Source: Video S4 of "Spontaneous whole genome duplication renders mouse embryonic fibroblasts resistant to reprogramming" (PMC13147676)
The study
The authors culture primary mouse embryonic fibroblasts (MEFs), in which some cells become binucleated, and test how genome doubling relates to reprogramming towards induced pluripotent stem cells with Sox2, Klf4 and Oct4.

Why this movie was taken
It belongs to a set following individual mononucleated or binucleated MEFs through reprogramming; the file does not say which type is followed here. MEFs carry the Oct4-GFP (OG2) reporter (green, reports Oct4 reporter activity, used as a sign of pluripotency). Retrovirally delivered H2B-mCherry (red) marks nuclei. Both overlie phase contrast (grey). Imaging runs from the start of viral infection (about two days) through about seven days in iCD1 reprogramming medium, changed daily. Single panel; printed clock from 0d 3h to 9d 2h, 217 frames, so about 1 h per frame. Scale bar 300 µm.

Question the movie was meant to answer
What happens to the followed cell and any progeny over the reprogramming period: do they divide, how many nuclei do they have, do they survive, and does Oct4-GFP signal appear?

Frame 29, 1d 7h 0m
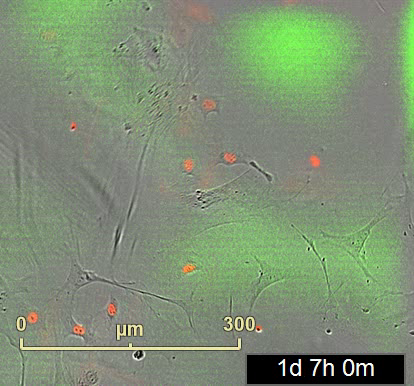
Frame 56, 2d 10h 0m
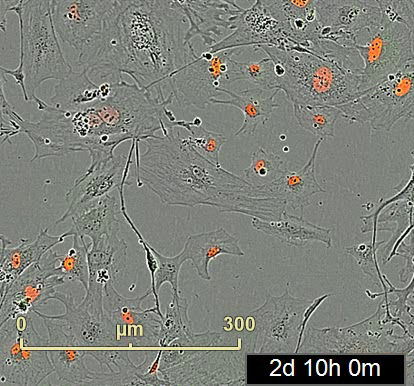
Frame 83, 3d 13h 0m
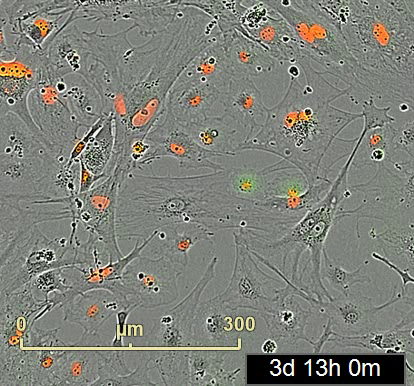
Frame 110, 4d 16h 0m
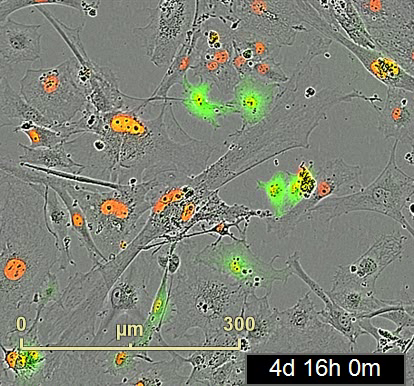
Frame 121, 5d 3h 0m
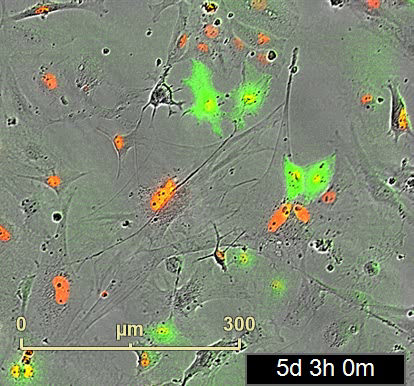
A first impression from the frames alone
Oct4-GFP onset follows time since a shared ancestor better than division history. Seen: the daughters of the 2d 6h division both become reporter-positive within roughly half a day of each other. One had already divided (3d 4-5h) and its daughters glow by about 3d 10-13h. The other glows faintly as a single cell by about 3d 23h, before it divides at 4d 2-4h. This corrects the summary's wording that each pair switches on after its own division. Inference: an inherited timer or primed state, set at or before 2d 6h (shared proviruses, factor dose or chromatin), may fix onset, rather than a division gate. Other relatives stay negative for days, so the priming would have arisen within the family.

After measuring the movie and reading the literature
Reporter onset needs no immediately preceding cell division
In one movie of fibroblasts being turned into stem cells, one cell began to glow well before it divided, while its two nieces lit up hours after their own birth, and these cousin branches were no better matched in time than cells of another family, so an inherited timer is not shown.

What cannot be tested comes first. The cause of reporter onset is out of reach: no raw channels, no integration or factor-dose data, and one family. The test that could be run, cousins against cells of another clone, came out against the proposed timer.

The seen part of the finding holds. A mitosis at 2d 6h gives A and B. B divides at 3d 4-5h; A not until 4d 3-4h. In a ring of cytoplasm around each nucleus, green excess rises at 3d 11h and 3d 13h in B's daughters and at 3d 20h in A, still a single cell. One cell of one thus glows 6-8 h before its own division. The nieces glow 6-8 h after their birth, A about 37 h after its own. Onset in this family does not need an immediately preceding division. With one such parent, I claim no more, and a long delay after the earlier mitosis remains possible.

The inference does not follow. Cousin gaps are 9 and 7 h (n=2). Six gaps across clones range from 0 to 9 h, because sisters E and F, probably of another founder, first glow within an hour of A. This match is limited: E and F are dim, and at a higher cut-off E is 3 h behind A and F does not qualify. Their ancestry is clear by eye only part of the way back. So the fair statement is that cousins are not closer than non-kin, not that they are further apart. C1 and C2, as closely related to A as A's other first cousins, stay negative to about 4d 4-7h; C2 seems to divide while dark. Later C1 ring readings are spill from a bright neighbour.

All five traced onsets lie 33-44 h after the nominal medium change, so a common start plus ordinary variation suffices. What speaks for inheritance is that sisters are close (2 and 1 h) and that both lines of one mother activate (2 of 2) while neither of her sister's does (0 of 2). That may be propensity, viral integration or chance.

No other opened movie supplies a second family. Fig. 2B already prints A's branch as a glowing single cell and then a pair, uncommented; Figs 3 and 4 hold no kin or onset analysis. Barcoded OG fibroblasts have already shown shared fate and latency among related cells (PMC5413903). What is left is one hourly example, of minor interest.

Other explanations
1) Timer or primed state fixing onset time, set in the A/B mother by 2d 6h (first reader). For: 2 of 2 daughters' lines activate, 0 of 2 of her sister's. Against: cousins 7-9 h apart, not closer than cross-clone pairs. About 12%.
2) Heritable propensity (whether, not when). Same 2/2 versus 0/2 pattern, compatible with chance; about 40%, overlaps with the leading account.
3) Own-division gate. Against: 1 of 1 late-dividing parent (A) is positive before dividing, also printed in Fig. 2B. Rejected as a necessary rule for A; n=1, so not a statement about MEFs in general. A gate with a long delay after the previous mitosis (6-37 h) is not excluded.
4) Proviral copy number or factor dose inherited by a branch. Not testable.
5) Neighbour effect. For: adjoining cells glow together in MOESM7. Against: C1 and C2 near A, and B2nbr touching B2, stay dark in the frames measured. About 8%.
6) Artefact: yellow debris on A and E distorts nuclear colour; neighbour glow contaminates rings (B2nbr f81-88, C1 f102-106); JPEG-like display scaling. Growing cytoplasmic signal kept by both A daughters makes onset real; timing uncertain by 2-3 h.

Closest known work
PMC5413903 (opened): barcoded OG-MEFs; related cells often share reprogramming fate, 10-30% synchronous sister reprogramming, 'fixed latency' within lineages, stochastic in the starting population. Same reporter and question. Differs: one-week barcodes, no hourly onset or mitosis timing. Left as new here: only one hourly example of onset 6-8 h before a cell's own division beside nieces lighting 6-8 h after theirs, and A's half is already pictured in Fig. 2B. PMC3617278: search result only, not opened. PMC4318260 and PMC2908494: tried, not available.

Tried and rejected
Nuclear G/R as general onset measure: spoiled by debris on A and E and by lost tracks, but usable for debris-free C1/C2. Cut-offs 4, 5, 8, 10, 15: order B1, B2, A holds at all; E and F match A only at 4-8. E/F ancestry: the parent was followed back by eye in the lower field from f48 to f28 and less surely to the lower founder at f5-6, with several similar red nuclei there and the scale bar over them. All five upper-founder nuclei at f36 are in the upper field, so E/F are probably another clone; whether the two founders were sisters before f1 is unknown. No near-duplicate frames; jitter up to 20 px registered. Only traced H2B-positive cells were counted; other glowing cells at the frame edge were not.

